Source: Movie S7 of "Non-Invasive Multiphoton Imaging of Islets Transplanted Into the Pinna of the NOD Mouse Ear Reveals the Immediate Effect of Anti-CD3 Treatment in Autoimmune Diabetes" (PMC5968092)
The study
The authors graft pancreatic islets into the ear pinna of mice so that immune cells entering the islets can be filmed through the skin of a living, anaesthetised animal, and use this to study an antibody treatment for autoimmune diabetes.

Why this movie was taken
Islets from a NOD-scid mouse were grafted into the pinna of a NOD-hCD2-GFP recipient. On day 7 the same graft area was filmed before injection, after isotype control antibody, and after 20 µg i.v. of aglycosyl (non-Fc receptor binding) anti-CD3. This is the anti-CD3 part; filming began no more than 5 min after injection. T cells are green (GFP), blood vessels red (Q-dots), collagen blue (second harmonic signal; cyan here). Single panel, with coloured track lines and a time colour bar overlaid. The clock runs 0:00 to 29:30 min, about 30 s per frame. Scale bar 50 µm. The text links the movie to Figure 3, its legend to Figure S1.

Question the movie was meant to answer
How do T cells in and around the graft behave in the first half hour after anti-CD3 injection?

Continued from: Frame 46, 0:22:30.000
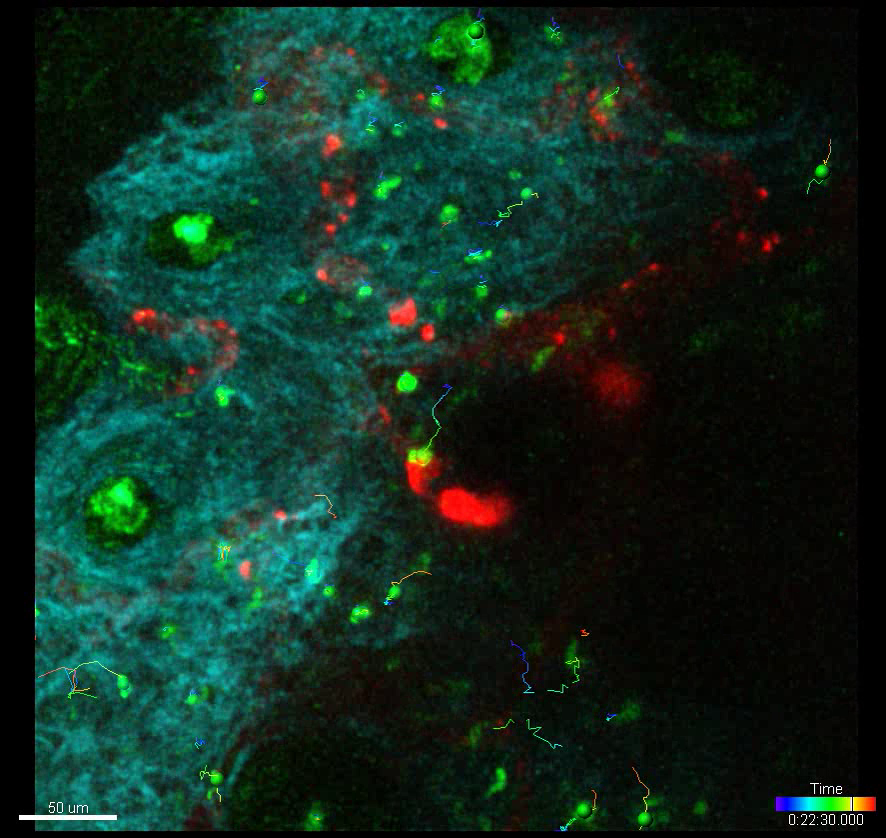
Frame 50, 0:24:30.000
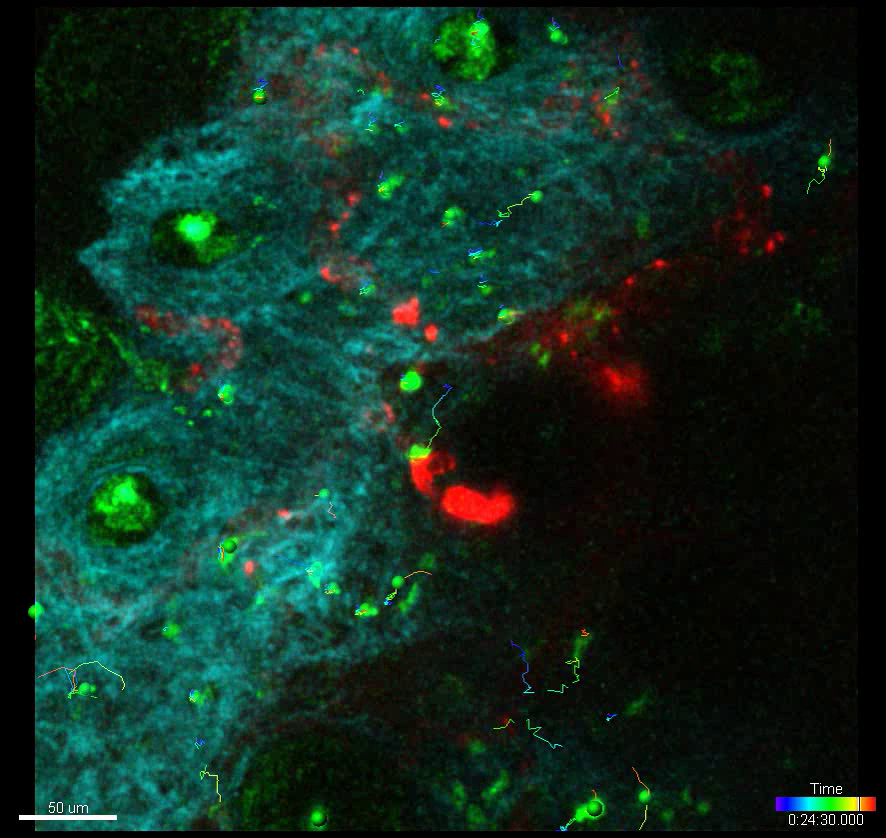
The T cell against the Q-dot patch has settled there: over two more minutes it moves only with the tissue, so its resumed crawl has become a prolonged stop. The persistence makes adhesion to the vessel segment, or a physical barrier, somewhat more likely than chance overlap, but neither antigen recognition nor anti-CD3 signalling can be read from it.

Elsewhere crawling continues. In the lower collagen-poor zone, a T cell advances about 10 µm, near 5 µm/min, and another farther in stays elongated while creeping roughly 5 µm. The lower dermal T cell that had stretched out and crawled earlier sets off again, covering about 12 µm by 24:00 before it is lost. The upper-dermis T cell slows to about 2 µm/min, so pausing still occurs cell by cell.

In the far lower dermis, the tracked signal shifts nearly 20 µm within one frame step, too far for ordinary T cell crawling; the track has probably switched between separate objects, which weakens its earlier curved path too. An elongated T cell and small GFP-bright fragments also appear in the dermis as the collagen changes focus, so neither establishes recruitment or cell breakup.

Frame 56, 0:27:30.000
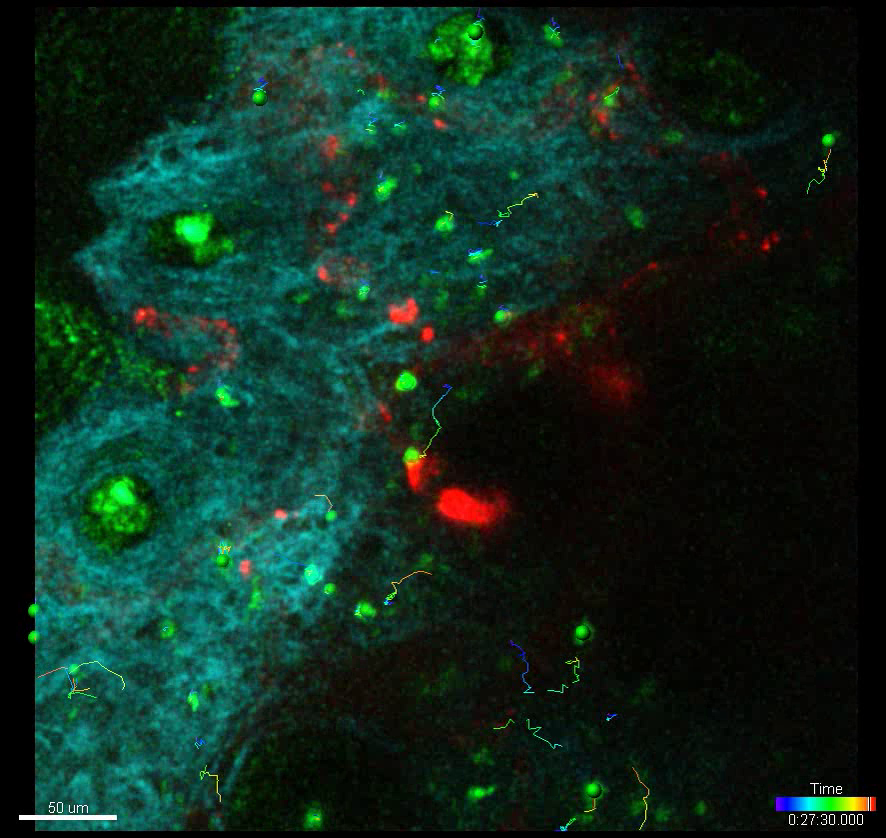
Crawling persists to about 26:30 and is brisk in some T cells, so anti-CD3 still shows no population-wide stop. From the collagen edge, one tracked T cell heads into the collagen-poor zone, covering about 17 µm by 26:30, near 8 µm/min, before detection ends. Its GFP is partly hidden by the tracking marker, so this speed depends on correct tracking. Deeper in that zone, another covers roughly 15-17 µm in 2.5 minutes before it too is lost, perhaps to another depth. The T cell outside the far vessel, stalled earlier, has advanced about 12 µm, a second reversible arrest.

An elongated neighbour becomes compact with little net advance, probably by retracting its rear. The T cell beside the lower dermal vessel keeps its stretched body in place while its marker hops about 7 µm along it. The cell against the Q-dot patch still holds, as does the junction cell.

A longer GFP signal sharpens beneath the lower dermal vessel, at the spot where it has come and gone about every ten minutes, so it is probably the same stationary cell in focus again rather than a recruit.

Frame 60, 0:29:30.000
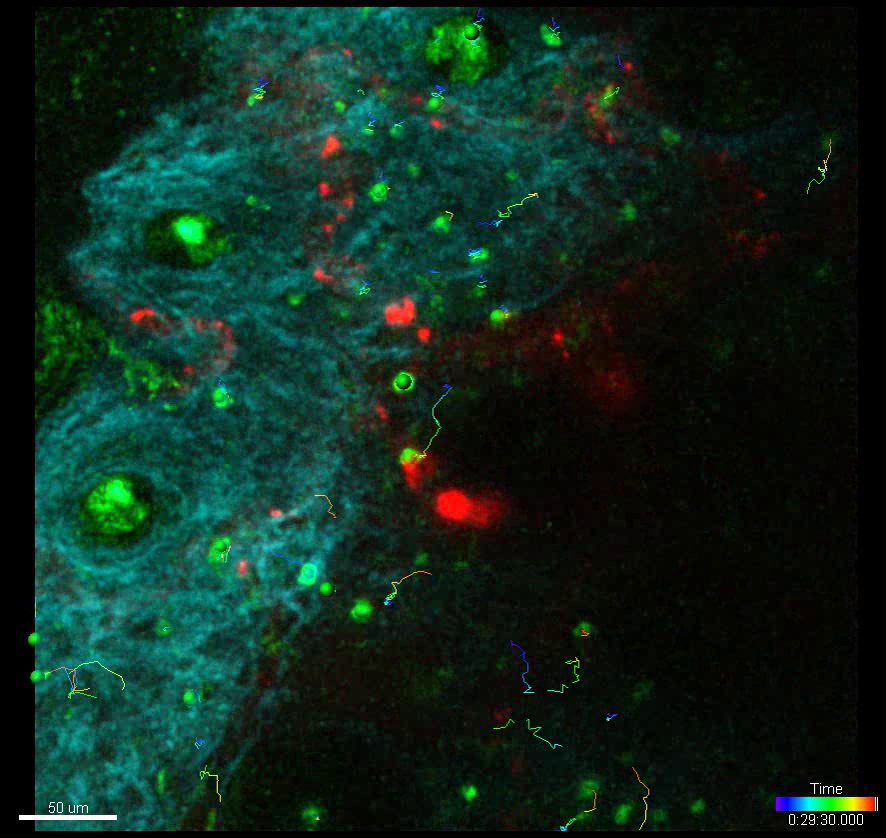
T cells whose GFP can be followed nearly all hold still in the last two minutes, about 30-35 minutes after anti-CD3. Almost none moves more than 4 µm beyond tissue drift: those that crawled minutes earlier have paused or passed out of view. The interval is too short, and too few crawlers remain visible, to call this a collective arrest; lulls are expected when only a handful of cells crawl at a time.

One tracking marker in the far lower dermis does move about 16-18 µm toward the margin of the field, near 9 µm/min. It covers any GFP, and it repeats a route that a marker took in the opening ten minutes, so it may be following fixed signals passing through the imaged depth rather than a migrating cell.

The T cell beside the lower dermal vessel keeps its stretched body in place, which favours stable adhesion over patrolling. The junction cell and the one against the Q-dot patch still only drift with the tissue.

The T cell outside the far vessel blurs to a smear as that vessel dims, so a depth shift probably hides it. The junction cell held its place before injection and after isotype antibody too, so its stillness here does not need anti-CD3.

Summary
Recipient T cells normally survey grafted tissue by stop-and-go crawling, and antigen contacts can hold them in place. Aglycosyl anti-CD3 binds the receptor complex with little Fc-mediated cross-linking, so it could slow them by giving a weak signal. Throughout the recording, most T cells held position, moving only as the tissue rocked. They were already confined in the first minutes, so no onset of arrest was captured. A minority crawled at about 2-8 µm/min in collagen-rich dermis and collagen-poor tissue. The T cell below the vessel junction began moving near 6:00, paused from about 13:00 to 17:30, resumed, reached a Q-dot patch by about 21:00-22:30 and remained there at 29:30. Its round neighbour at the junction moved only with the tissue. A lower dermal T cell left a long hold at about 12:00, and others crawled until about 26:30; almost none did so in the last two minutes. Tissue rocked sideways and in depth about every ten minutes, which explains many appearances and losses; recruitment and departure remain unproven.

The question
Largely. In the half hour after anti-CD3, most T cells show little net movement, while a minority crawl, pause and sometimes resume. Recordings of the same field before injection and after isotype antibody look alike: many of the same T cells hold the same places. Net shifts over 5 µm in five minutes made up about 11% of measured stretches before injection, 7% after isotype and 12% after anti-CD3, with medians of 1.4-2.3 µm. Confinement therefore preceded anti-CD3, and no large slowing is evident. Holding is also common for islet-reactive T cells inside pancreatic islets, about 3.5 µm/min and below 3 µm/min most of the time [PMC5778106]. A small effect cannot be excluded: this is one field, cells were located differently in this movie, filming began up to 5 minutes after injection, and tracks are shortened by depth shifts. Islet tissue is unlabelled, so behaviour inside and outside it cannot be compared.

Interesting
1. Neighbouring T cells behave differently: the junction cell holds while the one below it crawls. The same holds before injection, when a T cell at the lower site left the Q-dot patch and crawled about 16 µm away; if it is the same cell, it has now gone back. Their difference therefore does not need anti-CD3; activation state or local adhesion may explain it. Labelled anti-CD3 with a calcium reporter could relate receptor occupancy and signalling to speed.

2. The crawling T cell stops at a bright Q-dot patch and remains for seven to eight minutes. The patch is probably a vessel segment with pooled blood: before injection it formed a hollow loop continuous with vessels, and the vessel above it filled for a single frame at 12:30. A tracer-laden macrophage is less likely, though dermal perivascular macrophages do capture blood-borne material [PMC4961461]. I am confident of the stop, but not of contact. Finer z-stacks, an endothelial label and integrin blockade would separate these.

3. Q-dot signal along dermal vessels roughly halves between 4:30 and 24:30, at matching points of the rocking cycle, while collagen signal falls only about a tenth, so focus does not explain it. It was already falling in both earlier recordings, so anti-CD3 is not needed. Tracer clearance, bleaching or reduced flow could do this. A branch that fills only at 9:00 and 10:30 suggests intermittent flow. A fresh vascular dye and faster imaging could test this.

